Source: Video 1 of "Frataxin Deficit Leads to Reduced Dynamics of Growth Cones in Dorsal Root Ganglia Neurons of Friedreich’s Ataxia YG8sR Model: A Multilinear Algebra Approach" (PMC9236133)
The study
The authors culture adult dorsal root ganglion (sensory) neurons from YG8sR mice, a humanized model of Friedreich's ataxia with low frataxin, and from Y47R control mice. They film living growth cones, the motile structures at the tips of growing axons and neurites, and compare their shape and movement using manual tracking and computational methods.

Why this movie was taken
It is one of three control examples, from the first Y47R mouse, aged 2 months; three YG8sR movies are the counterparts. Neurons were grown on poly-ornithine and laminin with NGF and GDNF for about 12-14 h before filming. This is label-free phase contrast with a 40x objective, so grey levels do not report any particular molecule. There is a single panel with no printed clock or scale bar. Methods give one image every 30 s for 1 h, which fits the 120 frames. Pixel size is not stated.

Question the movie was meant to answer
How do the shape and position of a control sensory neuron's growth cone behave over one hour, including its broad flat part (lamellipodia), its thin peaks (filopodia), its base and its direction?

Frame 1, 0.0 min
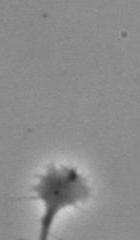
The adult sensory neuron ends here in a growth cone, the motile tip that pulls and steers its regenerating neurite across laminin. In growth cones generally, actin polymerises at the leading edge, pushing out flat lamellipodia and bundled filopodia while myosin helps draw the actin network rearward. Integrin adhesions to laminin couple that flow to the substrate, and microtubules then carry organelles and membrane from the shaft into the central domain, consolidating new neurite behind it. NGF and GDNF support this growth. The hour of filming asks how a control neuron balances protrusion, retraction and turning, as a baseline for low-frataxin neurons, in which impaired mitochondria might limit the energy or cytoskeletal control required.

At the start, the growth cone is spread into a broad fan on a narrow shaft, so it is adherent and not collapsed. Short peaks, probably filopodial tips, ring its front and sides, and one long thin process reaches sideways near the base. Phase contrast darkens thicker or denser material: the darker middle and neck suggest an organelle-rich central domain, while the paler flank is probably thin lamellipodium. The dense body near the front could be a vacuole, an organelle cluster or a ruffle. Open substrate lies ahead, but one frame cannot reveal whether the cone is advancing.

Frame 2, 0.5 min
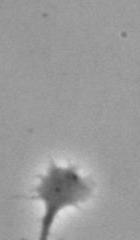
The growth cone is remodelling its rim without yet moving its body: within 30 s actin-driven protrusion and withdrawal have changed the front, while the neck and shaft stay put. At the front, on the side of the long lateral process, a peak now carries a thin, distinct spike, probably a filopodium lengthened by actin assembly at its tip, although a slight focus change could also sharpen it. Beside it, the margin has become a smoother, shallow notch, consistent with local withdrawal or rearward flow outpacing assembly.

The dense body near the front has shrunk, paled and spread inward along the margin. So quick a change makes an actin-rich ruffle folding back into the cone more likely than a stable vacuole, though a shifting organelle cluster remains possible. The small central granule and long lateral process persist, so the central domain and that side contact look comparatively stable. One interval is too short to show net advance or turning.

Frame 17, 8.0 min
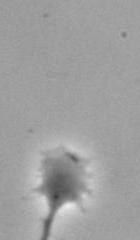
The growth cone is advancing its leading edge in bursts while its neck stays almost fixed, so it lengthens and narrows. A pale veil, probably thin lamellipodium, spreads from the front by 2 min, gives way to a dense arc along the margin at 3 min, and is partly withdrawn at 4 min. A second veil then reaches farther, and another dense fold forms on it by 8 min. These repeated, short-lived folds strengthen the ruffle interpretation: actin assembly probably pushes out membrane that lifts or folds back where adhesion is weak. The second advance suggests better coupling to laminin, but the neck shows no consolidation into new shaft yet.

The long lateral process fades after about 6 min, leaving a separate, shorter peak just ahead of it, and a filopodium on the opposite basal flank extended and then partly withdrew, so neither contact steered the cone. The granule is mobile after all: it moves steadily forward until about 4.5 min. A second dense body appears near the neck by 3.5 min, while the first still lies forward, so the one now near the neck is probably a different organelle rather than the first carried back.

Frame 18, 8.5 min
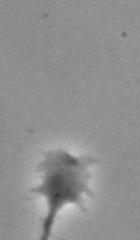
The growth cone has paused its advance and is redistributing protrusion sideways. The pale veil at the front has partly withdrawn, leaving a rounder margin, while the dense fold has broadened and merged with that edge. This fits a ruffle settling back as rearward actin flow, probably myosin-assisted, outpaces assembly where the new lamellipodium was weakly attached. That tempers my earlier suggestion of better coupling to laminin: at least part of the second advance did not hold.

Protrusion has not stopped elsewhere. Just beside the fold, a filopodium now reaches farther outward, and the opposite front flank has spread into a blunt, pale shoulder, so actin assembly is probably controlled locally around the rim. The basal peaks, the granule near the neck and the shaft all stay in place, so the cone shows no turning or consolidation. The central domain looks darker only because this frame is dimmer overall; relative to the background its density is unchanged, so there is no sign that organelles have entered.

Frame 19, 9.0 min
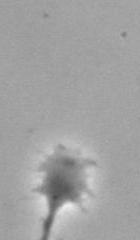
The growth cone has resumed pushing forward after a pause of a minute or less, now through one narrow point rather than a broad veil. A blunt peak with a small dense tip has emerged from the middle of the front, on a pale base that is probably thin lamellipodium. Local actin assembly most likely drove it out; the dense tip may be a small ruffle or a lifted edge.

Meanwhile, the large fold has paled, shrunk and come to lie inside the margin. That is what a ruffle would do if carried rearward by actin flow while fresh membrane spread ahead of it, although flattening of the fold could look similar. The filopodium beside it persists at about the same reach, and its outer end has become denser. That could mean a thickening contact, or membrane bunching at the tip before it withdraws; one frame cannot separate them.

The neck, its granule and the basal flank peak hardly change, so protrusion still has not pulled the central domain forward or turned the cone.

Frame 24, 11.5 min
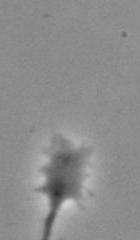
The growth cone is lengthening forward again, this time by turning its narrow point into a sheet. By 10 to 10.5 min a pale, ragged veil, probably thin lamellipodium, has spread around the point and carried small dense folds at its rim; the front then resolves into a pale forward lobe and a new pointed side lobe, with a notch between them. Actin assembly probably persists in the lobes while the margin between them stalls or is pulled back.

The old fold fades by 10 min, and a new dense patch forms behind the front at 11 min and lies farther toward the middle by 11.5 min, consistent with another ruffle swept inward. The side filopodium shortened by 9.5 min, so its dense end was membrane bunching as it withdrew rather than a lasting contact.

Behind, the broad central darkening contracts toward the neck, and the granule edges slightly forward. The basal flanks hold, so the central domain has not followed the front.

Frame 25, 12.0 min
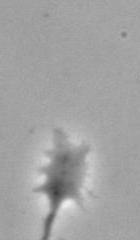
The growth cone is concentrating its advance in the forward lobe, while the side lobe beside it stops gaining ground. In 30 s the forward lobe has lengthened and narrowed, with a thin dense edge at its tip, probably new actin-rich margin or a small ruffle. The side lobe has drawn in slightly and become blunter, and the flank below it is straighter, with its small peaks mostly gone. Assembly probably still outpaces rearward flow in one lobe but not the other, so the two may be competing to set direction, though one interval cannot show which will win.

The dense patch behind the front has shrunk to a small spot without clearly moving back, and a second spot lies between it and the neck. That fits a ruffle flattening in place, or small organelles lying in the thin sheet, and weakens my inward-sweep reading for this patch.

The basal flank peak reaches slightly farther out, but the neck and its granule hold, so the central domain still has not followed.

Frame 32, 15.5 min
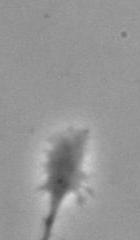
The growth cone has shifted its leading edge to the side lobe, and central material now follows for the first time. The earlier bias reverses: the forward lobe shrank by 13 min to a narrow stalk with a dense knob, probably a collapsing ruffle, while the side lobe pushed out a pale veil by 14 min. That veil filled the notch by 14.5 to 15 min, then resolved into a pointed tip. The tip reaches only about as far as the old lobe did, so the cone has leaned toward that side without extending its reach. A sheet on the opposite flank spread at 13 min but did not last.

After 14.5 min the granule leaves the neck and moves forward, and density drains from the basal region into the body, most of it between 14 and 15 min. Microtubule-based transport into an adherent lobe would fit, as would forward flow of the central domain; the dimmer last frame adds little to the change. The basal flank below the side lobe has narrowed, leaving thin filopodia or retraction fibres, perhaps early consolidation. The shaft swelling, now distinct, may be organelle cargo.

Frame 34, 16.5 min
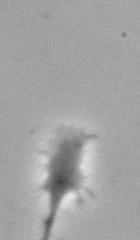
The growth cone is splitting its leading corner into two kinds of protrusion: a thin lateral filopodium and a broad, pale veil. The pointed tip of the side lobe bends outward by 16 min, then resolves into a slender process reaching farther sideways, probably lengthened by bundled actin assembly. Beside it, the front fills with a faint, blunt sheet, probably thin lamellipodium, that gains little forward ground. A dense spot now lies just behind the filopodium's base, either a ruffle carried inward or an organelle. The filopodium is probing sideways, but the body has not turned with it.

The granule has stopped moving forward, but the material that entered the body largely stays there: the body pales only slightly and the base does not regain its earlier density. Central entry has therefore paused rather than reversed. Consolidation would need the body to narrow around that material, which it has not clearly done yet. The thin basal processes persist, so those contacts, probably still attached to laminin, are outlasting the front's remodelling.

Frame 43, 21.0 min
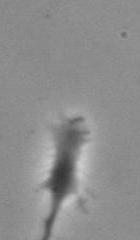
The growth cone is beginning to consolidate behind an advancing front: its rear body narrows while central material gathers and extends forward. From 17 min the density near the neck grows into a compact mass, then lengthens toward the front over several frames, adding to what had already entered the body. Microtubule and organelle entry probably contributes, but squeezing of the body by actomyosin could thicken it too; the darker last frame exaggerates only the final step. Not all cargo goes forward: a small dense body, probably the granule, slips back into the neck at 17 min, and dense material reaches the shaft swelling by 19 min, as retrograde transport would carry it.

The front cycles faster. A ragged veil pushes forward, reaching farthest at 18.5 min, forms a dense slanting edge at 19 to 19.5 min, draws back at 20 min, then carries a new fold ahead of that edge by 21 min. The lateral filopodium fades, with a thin tip still there at 19 min; only short spikes occupy that side now, so its probing has not turned the cone. The neck holds, and the thin basal processes increasingly stand apart from the narrowed body, as retraction fibres would.

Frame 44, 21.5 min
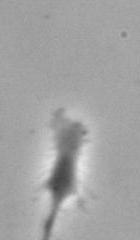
The growth cone has shifted its leading protrusion across the front, away from the flank with the short spikes. Within 30 s a pale, narrow lobe, probably thin lamellipodium, extends from the opposite front corner and reaches slightly beyond the fold seen at 21 min. That fold is gone: the corner beneath it is now rounded and lies farther back, leaving a notch between the two. Actin assembly has probably surged locally on one side while the ruffle flattened or was pulled rearward on the other. The larger side spike has shortened to a dense knob, consistent with a filopodium retracting and its membrane bunching at the tip.

The central mass still extends forward in this brighter frame, which supports real gathering of material rather than frame darkening alone. It has not visibly bent toward the new lobe, and the neck holds, so this is a redirected front, not yet a turn. The basal processes look fainter, but softer contrast makes detachment uncertain.

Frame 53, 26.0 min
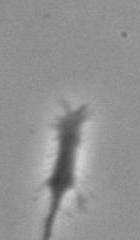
The growth cone is becoming a narrow, material-filled column while its front switches sides, losing ground and then regaining it. The lobe I described at 21.5 min did not hold: by 22 min it spread into a pale sheet that filled the notch, and by 23 min its edge had become a dense bar, probably a ruffle, which was gone by 24 min, leaving short spikes with the front drawn back. Protrusion then moved to the spiked flank, where a faint veil lengthened by 25 min and resolved into the present oblique point. A thin new filopodium now rises beside it, and together they reach slightly past the old lobe.

Behind this, density appears near the front by 24 min, separated from the rear mass by a paler waist, and that waist fills by 26 min. The darker frame exaggerates this, but the loss of the waist does not depend on overall brightness. Microtubules and organelles probably entered as actomyosin narrowed the body, suggesting further consolidation. The neck and basal flank remain anchored, so the column may be early shaft formation, with its direction still unsettled.

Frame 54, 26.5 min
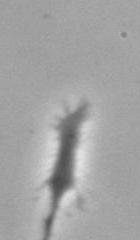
The growth cone is strengthening the protrusion on its spiked flank: within 30 s the oblique point has lengthened slightly and thickened into a blunt lobe with a pale, fuzzy end. Actin assembly at its margin is probably widening a narrow process into a small lamellipodium, as happened with the narrow point around 10 min. The thin filopodium beside it does not lengthen and its outer part is fainter, so it may be withdrawing, though softer focus could hide its tip. Short spikes persist on the opposite front flank, so actin activity is biased toward the lobe rather than confined to it.

The column stays filled without a waist in this brighter frame, which supports real entry of central material. Its densest forward spot still lies behind the lobe's base, however, so organelles, and probably most microtubules, have not clearly followed. The neck holds; the front is leaning sideways, but the cone has not turned.

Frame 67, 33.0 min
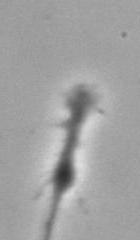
The growth cone is rebuilding itself farther forward, while its former body narrows into what looks like new neurite. The oblique lobe opens into a broad, pale veil by 28.5 min, probably thin lamellipodium. A curved dense edge on its outer side at 30 min, likely a ruffle or bending filopodium, is gone by 31 min, but the front keeps its ground and becomes a compact, spiky head nearly half an original cone length beyond its reach at 26.5 min, so this gain is real and held. Side spikes once at the front now lie behind it, and one lengthens by 32 min, suggesting a retained laminin contact.

Behind the head, actomyosin tension and microtubule bundling probably slim the column. Dense material gathers into a rounded bulb that shifts forward as the basal corners draw in, leaving thin processes, probably retraction fibres. The neck is therefore no longer fixed, but my reading of the filled column needs tempering: most organelles probably stayed at the rear, or were squeezed back there. The cone now leans modestly toward the lobe, an early turn at most.

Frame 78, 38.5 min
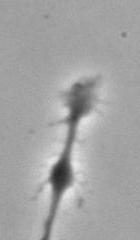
The growth cone is separating into a small motile head and a rear bulb, joined by a link that now looks like young neurite. The link thins gradually, most clearly by 37.5 min, while the bulb becomes somewhat wider and rounder without moving forward. Microtubule bundling and actomyosin tension probably slim the link, squeezing out or trapping organelles behind it. The bulb's earlier forward shift has therefore stalled, and it now resembles a varicosity more than a following central domain. Sharper focus from 37 min makes its darkening unreliable, but its rounding began before that.

The head keeps cycling. A dense arc, probably a ruffle, and a long oblique filopodium at 34 min give way to a narrower, knobbed front. From 36 min the dense core of the head slides rearward by about half the head's length and gathers at its base by 38 min, probably carried back by actin flow or packed there by contraction. Ahead of it a pale veil spreads from 36.5 min and gains a dense edge and a new oblique spike, adding only slight reach. The side filopodium at the head's base lengthens and persists, suggesting a laminin anchor; bias toward the spike's side continues, without a clear turn.

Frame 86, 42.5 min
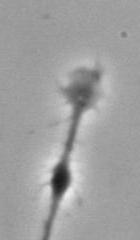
The growth cone is moving its head forward and leaving new neurite behind. The oblique spike first widens into a pale arm that reaches outward and hooks at its tip by 41 min, probably through local actin assembly with weak adhesion at the end. By 42 min it has pulled back into a dense knob, consistent with a collapsing ruffle, while a pale veil fills the front beside it. That squares off the front, so the spike's side again fails to win a turn.

The head's base has advanced too, lengthening the slender link. The side filopodium, fainter near its root, stays in place and now joins the link behind the head, which supports the laminin-anchor reading. A pale spot, visible in the head from 40.5 min, shifts toward the link at the end; it may be a vacuole taken up at a ruffle and carried rearward.

The bulb slims into a spindle and slips slightly backward, so its contents are not following the head. Its basal processes shorten or fade, suggesting weakening contacts there.

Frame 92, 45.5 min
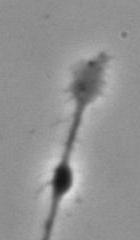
The growth cone is pushing its head forward again and elongating it toward the former spike's side, while its base follows at roughly half the pace of the front. A faint spike at that corner broadens into a pale lobe by 43.5 min, probably as actin assembly spreads from a bundle into a lamellipodium, and a veil then fills the front beside it. At 44.5 min the margin becomes a dense slanting bar, which gathers into a knob at the leading corner by 45 min. That fits a ruffle folding up, and a new knobbed process already reaches past it as the dense remnant shrinks inward. The opposite side spike has shortened, so the bias toward this corner has strengthened, though the link has not bent into a turn.

The rear of the head narrows as it goes, so more of it is becoming link. Two earlier readings weaken: the pale spot stays near the head's base until 45 min instead of entering the link, and a thin process beside the bulb is clearer and longer, so contacts there are not simply being lost. The bulb rounds slightly but does not follow the head.

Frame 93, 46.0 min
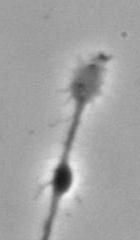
The growth cone has stopped extending its leading process and is thickening its end instead. Within 30 s the knobbed process at the forward corner has gathered into a dense, wedge-shaped crest, but its tip reaches hardly any farther. A pale bridge, probably thin lamellipodium, still joins it to the head. Continued actin assembly at a weakly attached edge would lift or fold the membrane this way, making a new ruffle. A bunching, retracting tip could look the same, and the next few frames should separate the two.

Behind the bridge, the older dense remnant has flattened into a paler cap at nearly the same place, so this ruffle seems to be settling rather than being swept far inward. The pale shoulder on the opposite front corner has drawn in, leaving a faint spike, which narrows the front and keeps protrusion biased toward the crest. The head's base, link, side filopodium and bulb hold their places, so the cone has neither advanced nor turned.

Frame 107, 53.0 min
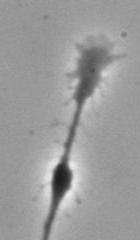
The growth cone is advancing its front again, after folding back one large ruffle. The crest I left undecided was probably a ruffle: by 47 min a pale veil, probably thin lamellipodium, has replaced it and reaches farther forward. At 47.5 min the veil's whole edge becomes a straight, dense bar, the strongest ruffle so far. Over the next minute and a half the bar thickens into a crescent and moves rearward, then fades, as rearward actin flow would carry folded membrane. Spread then shifts toward the middle of the front, ending in a broad, ragged veil well ahead of the 46 min reach, so the corner bias has not become a turn.

A filopodium extends sideways by 50.5 min, shortens by 52 min, then extends again from the same flank and gains a wider base by 53 min, probably as lamellipodial actin fills in around it. A small granule moves forward between 50.5 and 53 min, favouring organelle entry, perhaps along microtubules. The head's rear narrows while its base barely advances. Fine spikes along it, perhaps retraction fibres, stand out from 50 min, but focus sharpens then, so they may not be new. The bulb tapers rearward without following.

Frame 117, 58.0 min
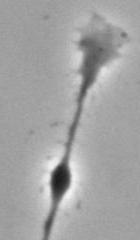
The growth cone is making one of its clearest steps forward: its front advances, its head re-expands into a fan, and this time the base follows, converting rear head into slender link. The lateral filopodium is webbed by a veil, probably thin lamellipodium, by 54 min, but pushes out again from the same flank at 55.5 to 56 min before drawing back into a broader point. Dense folds, probably ruffles, appear at the front (54.5 min), on the filopodium's side (55.5 min) and at the opposite corner (56.5 to 57 min), so assembly and adhesion seem locally regulated. The last fold fades as a pale, pointed sheet extends well ahead by 58 min, reaching a particle on the substrate that has not moved.

The granule advances steadily with the head, strengthening the case for organelles following, by microtubule transport or carriage with the central domain. The narrowing rear loses most of its fine spikes, consistent with contacts releasing under actomyosin tension. The bulb stays behind, and the side anchor remains joined to the link by a faint thread. The fan leans toward the former filopodium, but its tip remains nearly in line with the link, so this is advance more than turning.

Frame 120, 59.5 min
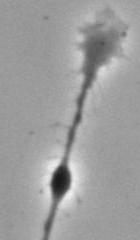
The growth cone ends the hour still protruding, with central material filling the head while its base keeps moving up behind it. The front's pale point shifts toward the particle's side and slightly forward, probably as actin assembly moves along the rim, and the base gains about as much as the front, so the link lengthens at the head's expense. The old corner fold fades, and a new dense fold appears farther forward by 59 min and becomes a slanting streak, consistent with another ruffle. The particle-side flank draws in below the particle, leaving a thin spike that could be a retraction fibre or a filopodium.

The central density broadens forward and the granule reappears farther ahead after blurring at 59 min, supporting continued organelle entry. The link becomes beaded behind the head, perhaps from cargo or trapped cytoplasm, while the large bulb stays behind and the side anchor keeps its faint thread to the link.

Across the hour, this control cone advanced by about four of its original lengths through repeated, mostly short-lived protrusions, consolidating slender neurite behind it without a sustained turn.

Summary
A growth cone advances when actin pushes out its rim, adhesions to laminin hold some of that gain, and microtubules and organelles follow as the rear narrows into neurite. That molecular scheme comes from other work; phase contrast shows only shape and density. Both edge assembly and myosin drive actin rearward in growth cones (PMC3281045).

This control cone starts as a broad fan (0 min). Over the next 20 minutes it lengthens while its neck stays nearly fixed, as veils, folds and spikes appear and withdraw within minutes (11.5 min). Density moves from the neck into the body at 14 to 15 min. From about 17 min the body narrows and dense material gathers, and the lead switches between front corners (21.5 min). By 33 min the cone separates into a motile head and a rear bulb, and by 42.5 min a slender link, probably young neurite, joins them. The head's dense core slides back to its base by 38 min, then moves forward again. At 59.5 min the head is a fan again, three to four original cone lengths ahead, while the bulb remains near the starting site.

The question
The movie answers this partly: clearly for this one cone's behaviour, but not for its mechanism or for control neurons generally. The shape cycles from fan (0 min) through a narrowed column (21.5 min) to a compact head (42.5 min) and back to a fan (59.5 min). Individual protrusions come and go, yet the front as a whole moves at a nearly steady pace, about one original cone length every 15 min. Lamellipodia-like veils account for most of the forward gains, and many fold back as ruffles, most strikingly at 47.5 to 49 min. Filopodia-like peaks usually last minutes, although one side process persists. The base is less regular: the old neck shifts only slightly, a new base at the front of the link advances from about 34 to 46 min, nearly holds to 53 min, then advances to the end. Direction wavers, but the path stays close to the original shaft axis. Missing scale prevents absolute speeds, and frataxin's effect needs many cones of each genotype.

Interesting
First, the dense bulb forms near the original cone's site and stays there, drifting back slightly (42.5, 59.5 min). It may be a varicosity of organelles or cytoplasm left behind during consolidation. I am confident it stays, unsure what it contains. Similar dense swellings are left behind in sampled frames of all three YG8sR movies, while the leading cones of the other two control movies leave none obvious. Frataxin-deficient sensory neurons form spheroids that retain mitochondria (PMC5583981), but in much older mice and longer cultures. Because one also occurs in this control, a swelling alone should not be read as disease. Mitochondrial, lysosomal and tubulin labels, counted across many cones, would show whether they are the same thing.

Second, leading corners alternate, yet the path stays nearly straight. Competing protrusions may average out, or microtubules may stabilise only those near the shaft axis. I am confident of the alternation, unsure of the cause. The other two control cones bend or branch, so straightness is not a rule for controls. Imaging actin with EB3, a marker of growing microtubule ends, and mildly damping microtubule dynamics would test it.

Third, a side process stays in place as the head passes and remains joined to the link by a faint thread (42.5, 59.5 min). It could be a retained adhesion, a future branch or a membrane remnant. Persistence is fairly clear; function is a guess. Longer filming with paxillin and tubulin labels would distinguish these.

